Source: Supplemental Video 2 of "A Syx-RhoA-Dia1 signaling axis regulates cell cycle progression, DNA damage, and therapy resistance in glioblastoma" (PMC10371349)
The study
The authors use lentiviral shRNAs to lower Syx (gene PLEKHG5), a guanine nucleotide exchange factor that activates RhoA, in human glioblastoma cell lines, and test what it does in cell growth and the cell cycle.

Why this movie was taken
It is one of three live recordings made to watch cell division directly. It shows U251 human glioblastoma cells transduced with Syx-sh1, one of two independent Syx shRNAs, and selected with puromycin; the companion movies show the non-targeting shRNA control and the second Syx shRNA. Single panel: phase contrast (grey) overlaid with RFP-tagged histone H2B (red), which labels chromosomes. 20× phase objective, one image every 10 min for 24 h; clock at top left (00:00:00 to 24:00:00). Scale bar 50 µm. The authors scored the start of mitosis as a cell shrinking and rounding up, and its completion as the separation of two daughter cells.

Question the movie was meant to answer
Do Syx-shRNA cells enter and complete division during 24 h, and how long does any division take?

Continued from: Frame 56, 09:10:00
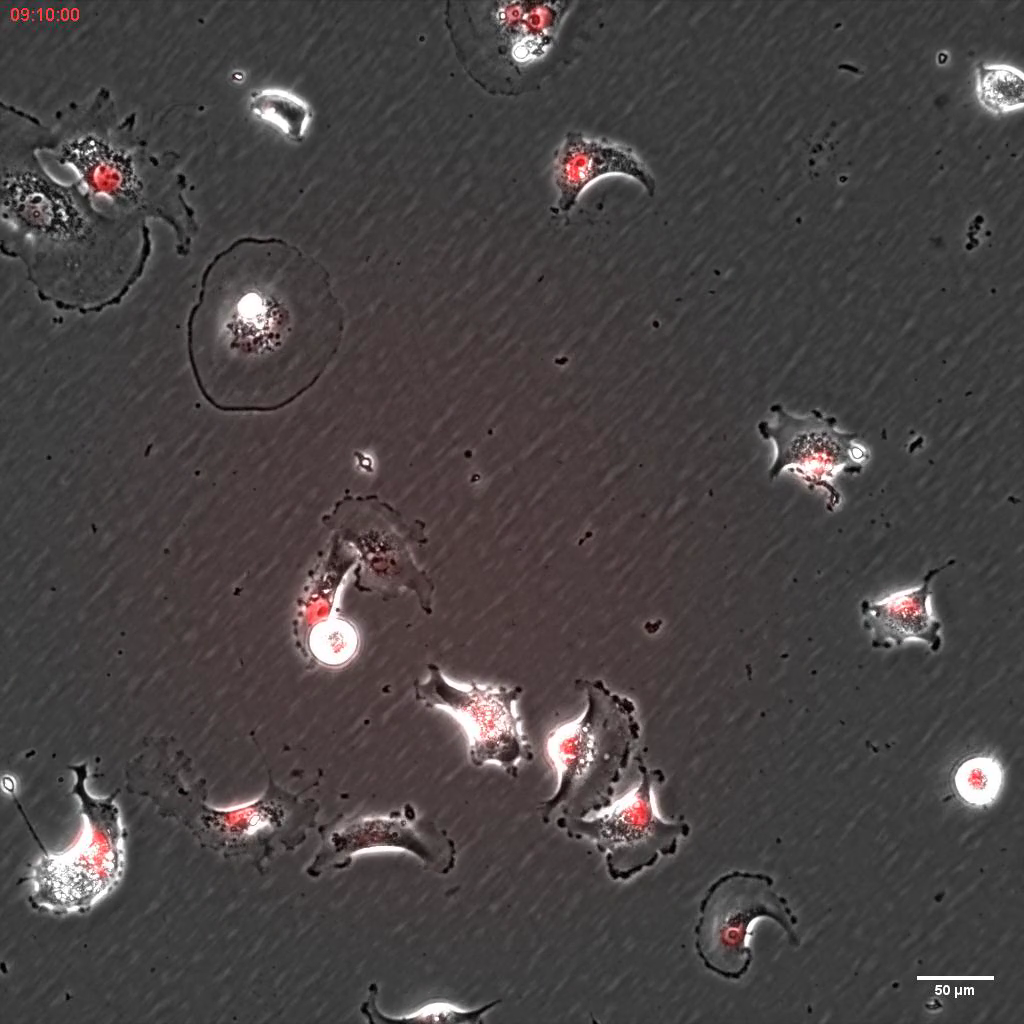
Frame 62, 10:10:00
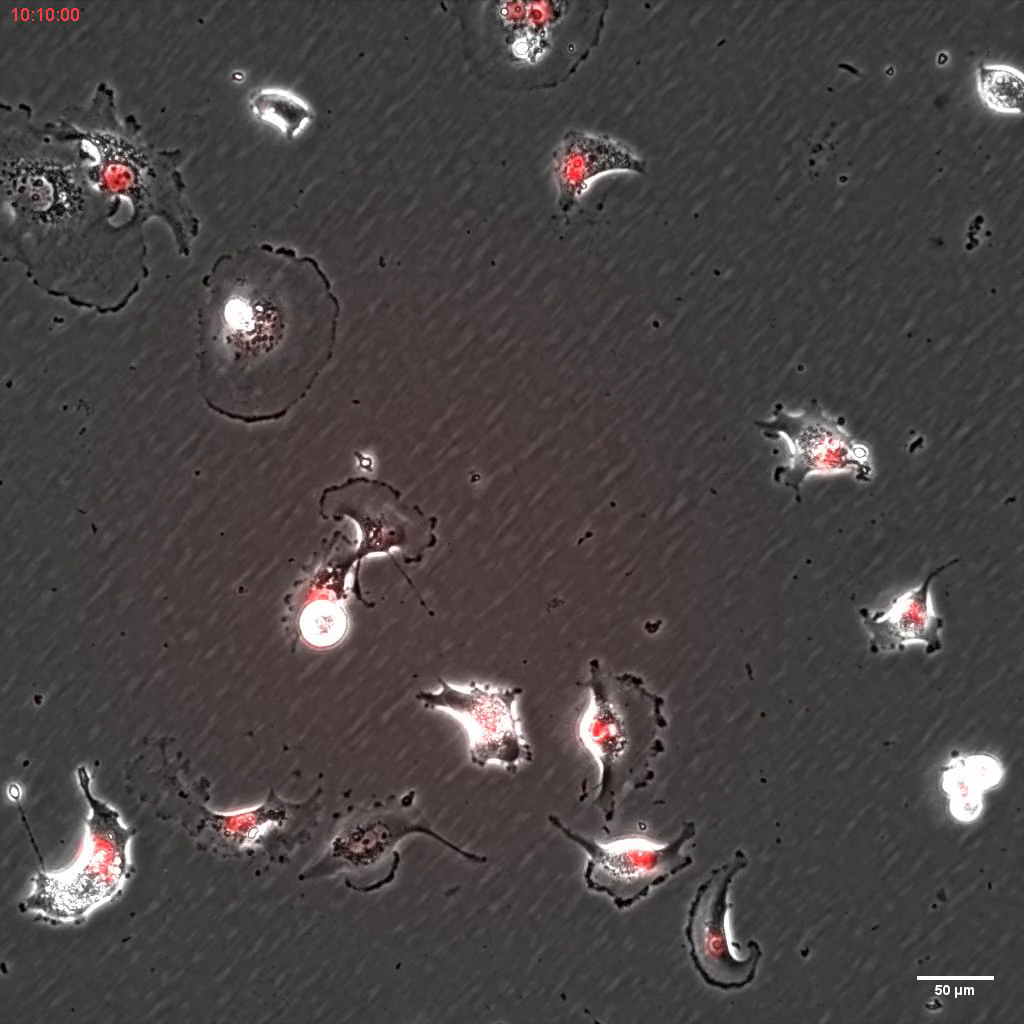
The rounded lower-right cell changes abruptly about an hour after rounding. It stays a smooth, phase-bright sphere with a small central H2B patch until 10:00, then by 10:10 has at least three bright lobes. The timing suits anaphase and cytokinesis, when RhoA-driven ring constriction raises internal pressure and the poles can bleb. H2B remains a faint patch among the lobes on one side, without two clear sets, so multipolar division, failed cytokinesis and apoptotic blebbing also remain possible. Two separate daughters are not yet visible, so the authors' endpoint is not met.

The lower sphere is still round at over ten hours, making an ordinary mitosis unlikely.

The right-hand trio member and the cell below it lose their overlap by about 09:40–09:50; the lower one forms a smooth rear facing its former partner and a front facing away, again fitting contact inhibition. The crescent left of them reverses polarity, growing a small lamella on its formerly concave side while a long tail trails sideways.

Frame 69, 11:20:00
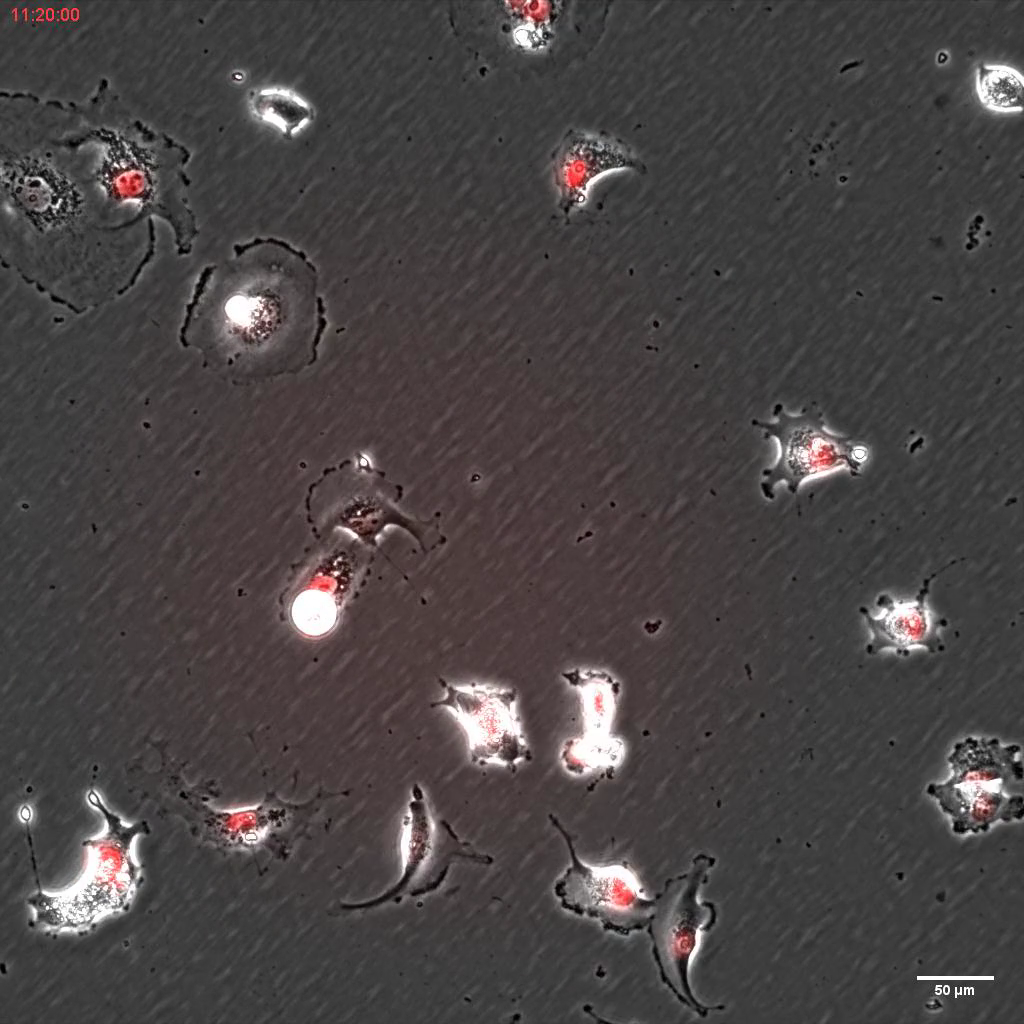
Two Syx-shRNA cells now give the best evidence that chromosome segregation proceeds. The lower-right cell re-spreads from about 10:30, which argues against the apoptosis I had kept open. By 10:50 it holds two H2B masses within what looks like one ruffled outline. Its three lobes had drawn back into an oval body by 10:30, so furrow regression leaving a binucleate cell is possible. The bright seam between the masses could instead be the border of two closely pressed daughters, so completion is unproven.

The crescent cell of the lower central group rounds between 10:20 and 10:30, with H2B compacting to a central patch. After about 40 minutes as a sphere it elongates and blebs at 11:10. By 11:20 it is dumbbell-shaped with H2B signal at both ends, fitting anaphase and cytokinesis, probably driven by Ect2 or residual Syx activating RhoA. A thick neck still joins the halves, so the authors' endpoint isn't met.

The older sphere stays round past eleven hours.

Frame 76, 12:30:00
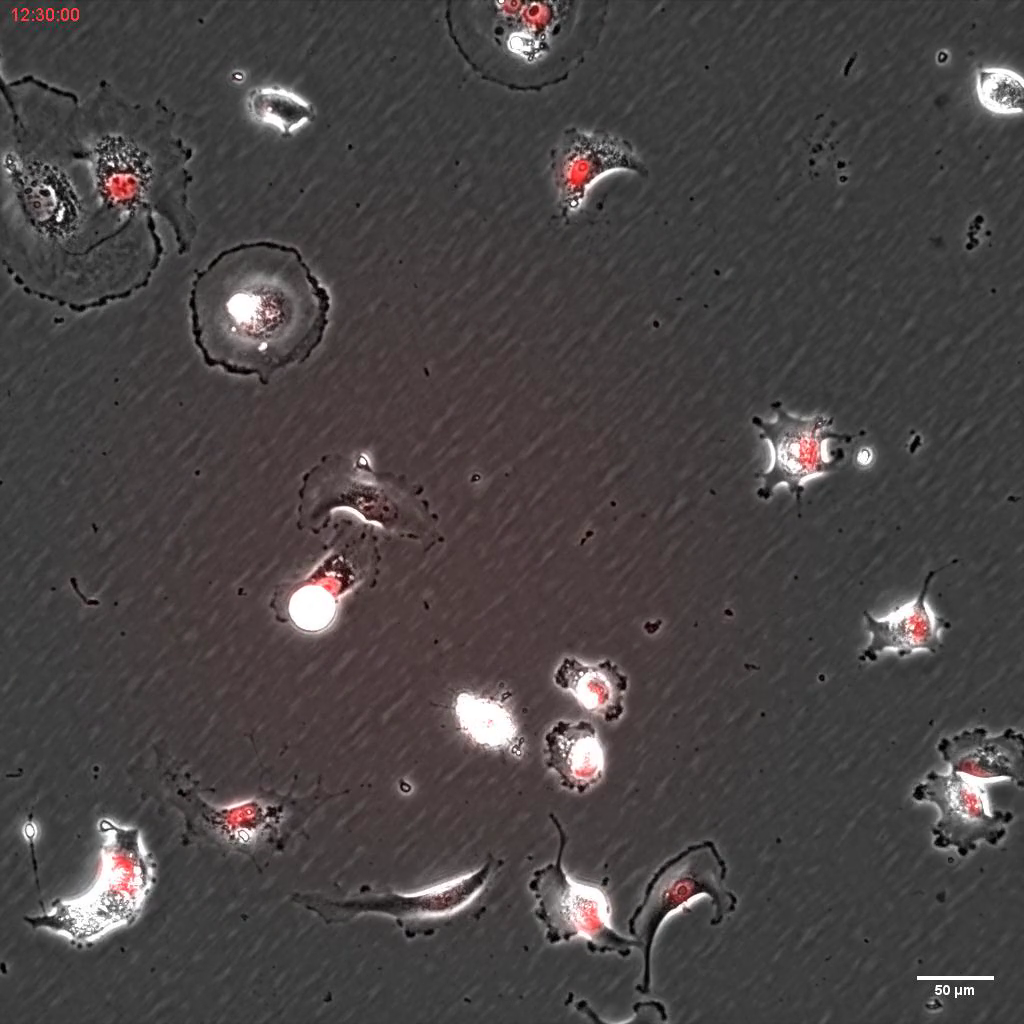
Syx-shRNA cells can finish division at an ordinary pace: the two bodies of the dumbbell cell of the lower central group separate by 11:30, 60–70 minutes after rounding. Each daughter has its own H2B mass and ruffled lamella. A thin strand already crosses the gap at 11:30, the facing edges touch at about 11:40–11:50, and a strand remains until about 12:20 before a gap shows at 12:30. It may be a midbody bridge awaiting abscission, or only contact between ruffles. Furrow constriction therefore still works in this cell, probably through Ect2 or residual Syx activating RhoA.

The lower-right pair now looks like two daughters, each with one nucleus and a separately oriented lamella along a sharpening border. This weakens furrow regression, although they still touch and the moment of separation is unclear.

The cell left of the new daughters pulls in its processes between 11:20 and 11:30 and stays compact and phase-bright. Its rough oval outline, hidden H2B and small blebs by 12:20 leave mitosis or early apoptosis open.

The crescent below realigns, withdraws its side arm and leaves its beaded tip behind by 12:00, showing rear release by tearing. The old sphere remains round past twelve hours.

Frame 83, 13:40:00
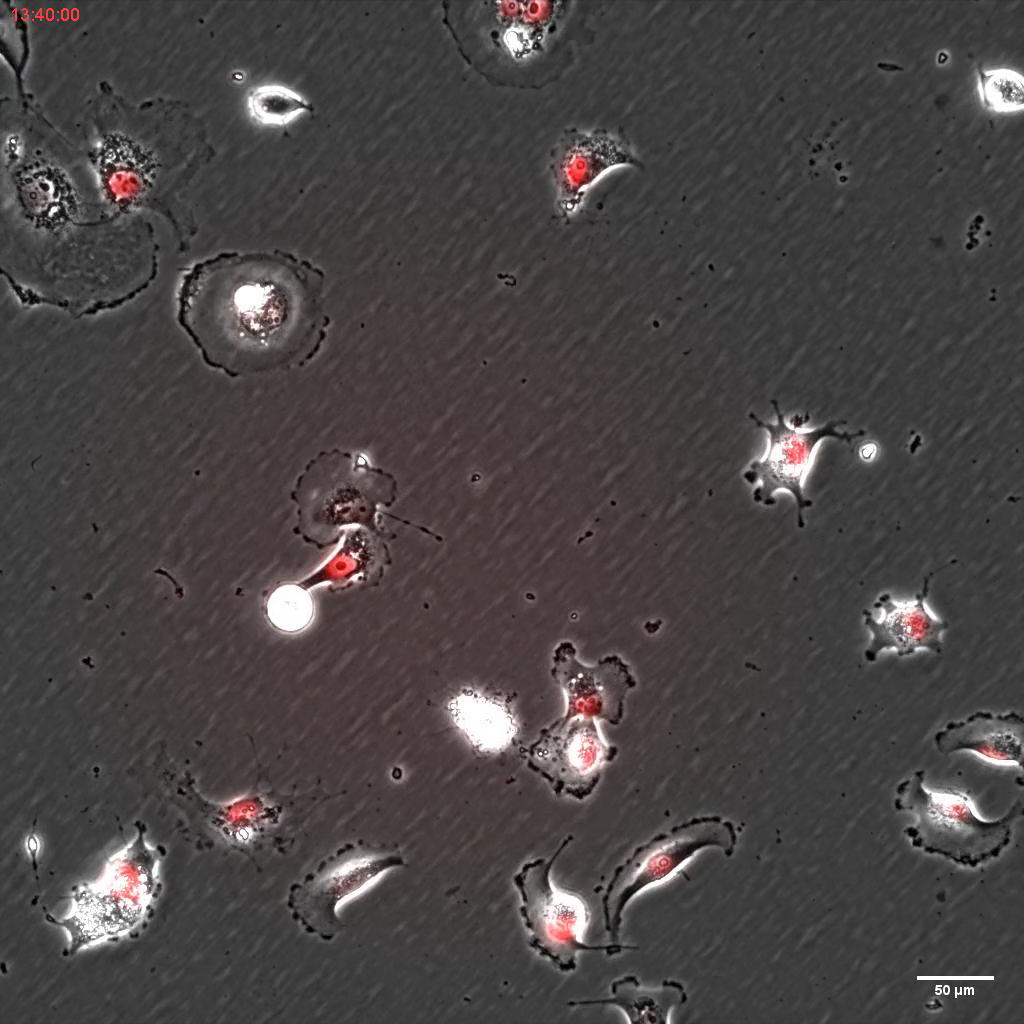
Syx-shRNA cells now give a second well-supported division. The lower-right daughters begin to part at about 12:50 and a clear gap separates them by 13:00, each with its own H2B mass and a lamella facing away from its sibling. This makes furrow regression into one binucleate cell very unlikely. Visible separation comes just under four hours after rounding, but two nuclei were present by 10:50, so cytokinesis probably finished much earlier and the daughters merely stayed pressed together.

The lower central daughters do the opposite: they touch again from 12:40 and now overlap, while H2B-poor holes, probably nucleoli, reappear in the upper nucleus, fitting G1 entry. An unresolved midbody bridge could have drawn them together, or simply spreading.

Their compact bright neighbour has stayed ragged and blebby for two hours without dividing, which favours dying over mitosis. The old sphere now clings to its neighbour's stretched tail.

The crescent below withdraws its tail by 13:20 and builds a broad front on that side, so its front–rear axis, probably set by Rac and RhoA, remains readily reversible.

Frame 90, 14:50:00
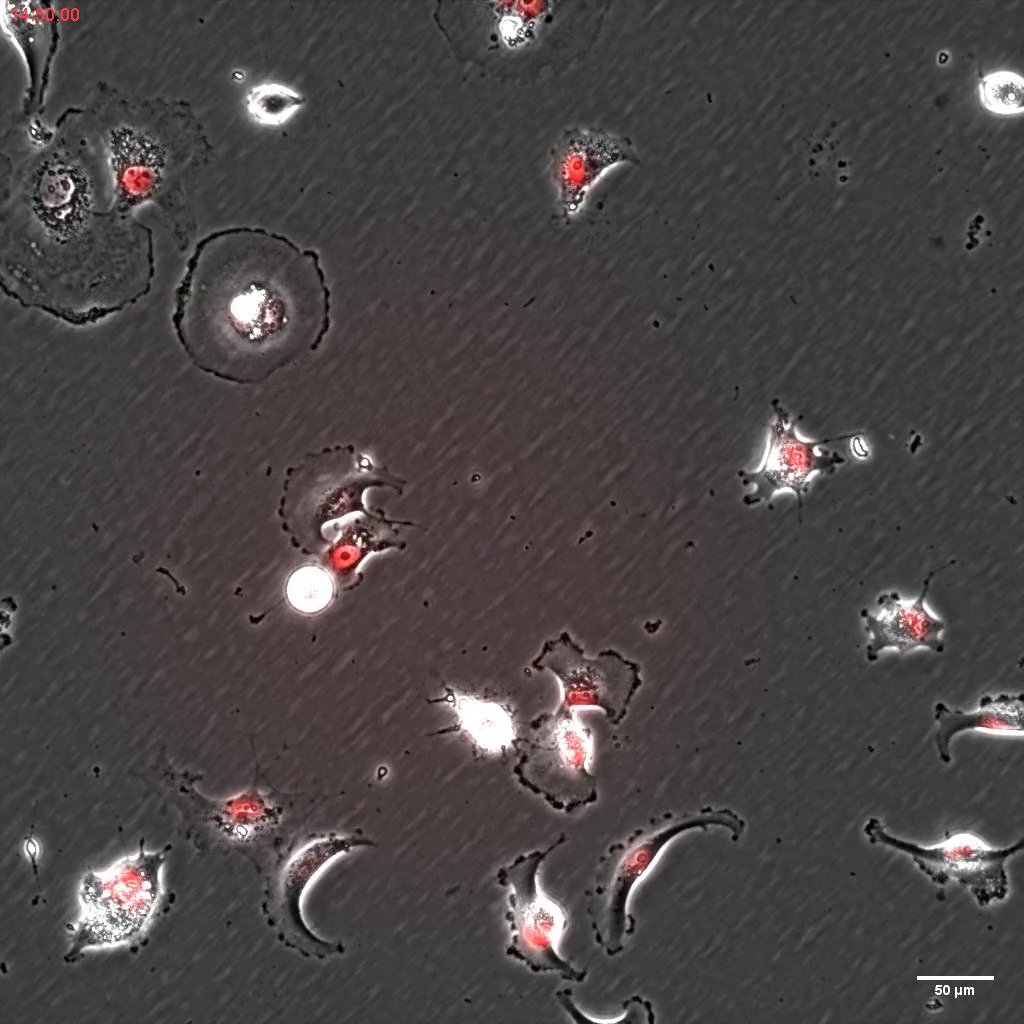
No new division begins clearly in this interval, while both daughter pairs polarize away from their siblings. The lower-right daughters move farther apart: the lower one reduces its broad front and stretches into a long, two-armed cell from about 14:10, and the gap between the two nuclei grows. This confirms that they are mechanically independent. The lower central daughters still touch at a narrow waist, but now build fans on opposite sides with their nuclei near the contact. This fits contact inhibition, with Rac-driven protrusion probably confined to free edges; a persisting midbody bridge remains possible.

Their ragged bright neighbour extends several thin processes from its far side from about 14:20 and tapers toward them. Such renewed protrusion weakens my earlier preference for dying, though it has neither spread nor divided.

The old sphere, round for nearly fifteen hours, moves toward its neighbour's body, leaving a thin anchored tail tip beyond it. The neighbour's shortening tail probably carries it passively.

The lower-left crescent fans out, then deepens its smooth concave rear, consistent with continued actomyosin contraction.

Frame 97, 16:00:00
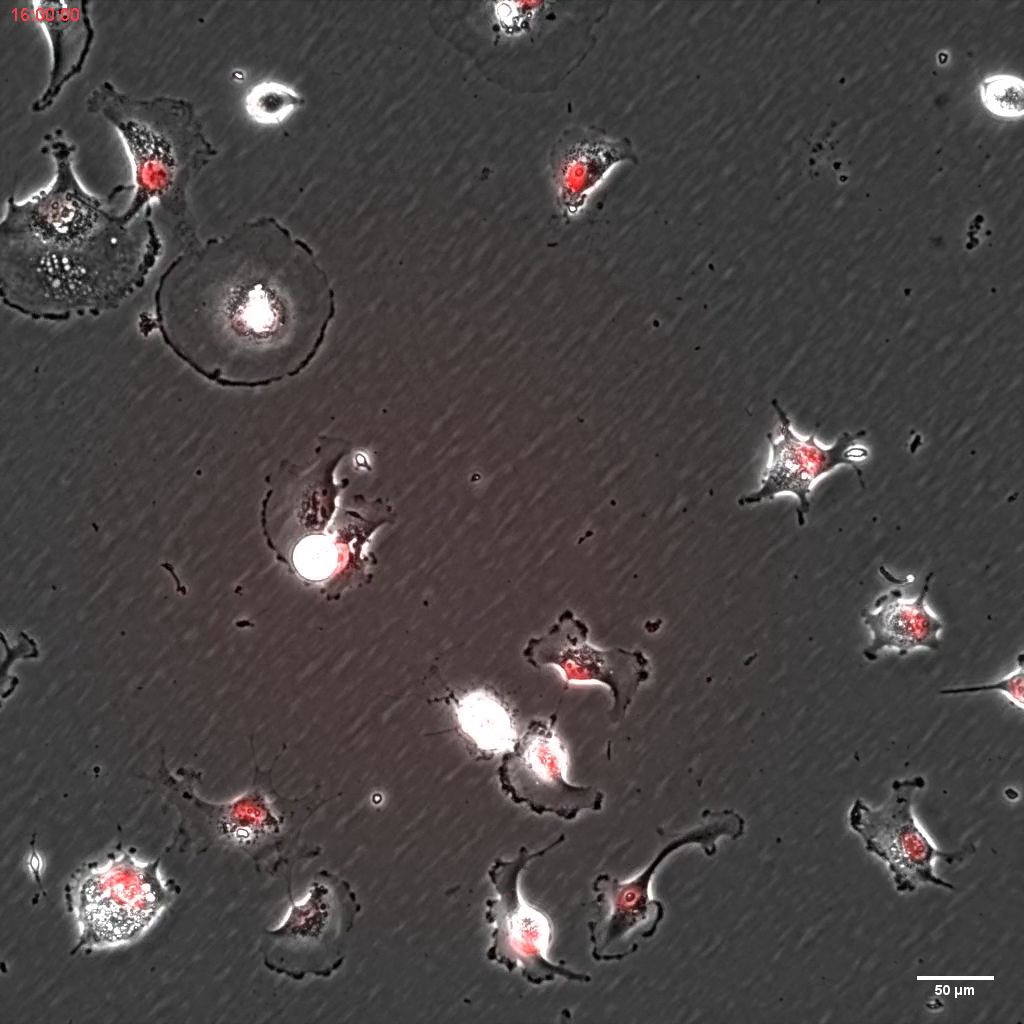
The division of the lower central cell now ends in two independently moving daughters. Their narrow waist stretches to a strand by about 15:40, thins to a fine fibre at 15:50 and breaks by about 16:00, leaving short remnants on both cells and one H2B-marked nucleus on each side. Opposing traction from the two fans probably pulled the contact apart. The strand could be a residual midbody bridge, since a thin strand also joined these daughters in the first hour after their bodies separated, or merely adhesive contact from their later overlap; without a midbody marker these cannot be told apart.

The lower-left crescent shows how quickly Syx-shRNA cells can reset polarity. It collapses into a compact body by 15:20, then builds a fan on its formerly concave side. This fits rapid adhesion release and contraction, probably followed by Rac-driven protrusion at the new front.

No other cell visibly divides. The ragged bright cell draws in most processes and becomes oval, so its fate stays unresolved. The old sphere, now sixteen hours round, lies against its neighbour's nucleus after the neighbour's tail withdraws, leaving a remnant behind and supporting passive transport.

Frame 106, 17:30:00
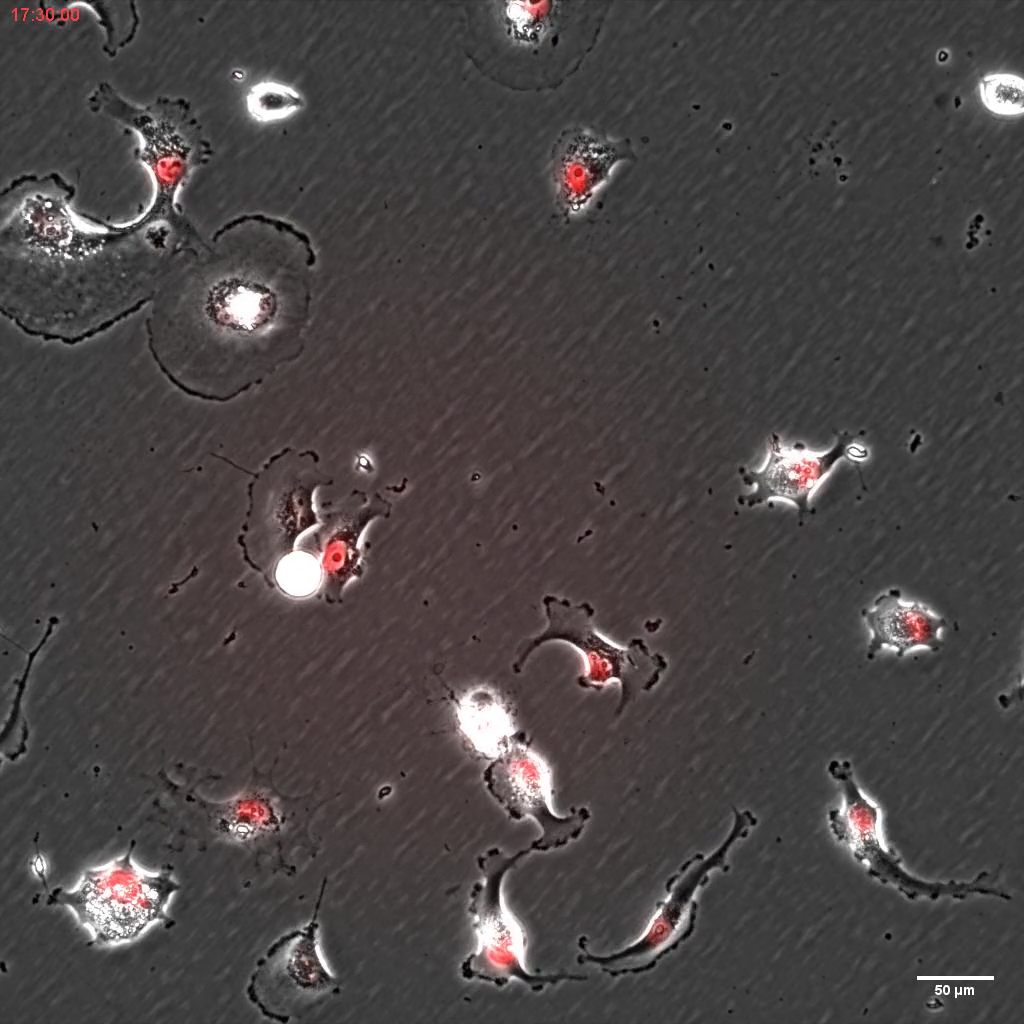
No Syx-shRNA cell visibly enters or completes mitosis here, and the two recent divisions are followed by continued migration of the daughters. The lower central siblings stay apart. The upper one draws the side facing its former partner into a deep, smooth concave edge while ruffles persist at its outer arms, which suggests actomyosin tension between separate adhesions. Its sibling's broad fan shrinks as it extends an arm downward, touching or nearly touching the next cell by 17:30.

At lower right, the lower daughter of the earlier division changes from four-cornered to a thin body with a long tail, mostly between 17:00 and 17:30. The lower-left crescent narrows by 16:40, then fans out again by 17:30, leaving a thin fibre behind. Its polarity remains labile.

The upper-left disc becomes less symmetric, with ruffles concentrated on separate arcs, perhaps the first step toward a front–rear axis.

The old sphere slides off its neighbour's nucleus, showing that nucleus intact. The ragged bright cell stays rounded with no division, and from about 16:20 a large phase-dark bleb lifts from its far end and persists. That bleb, probably membrane parted from its actin cortex, again favours dying over mitosis without proving it.

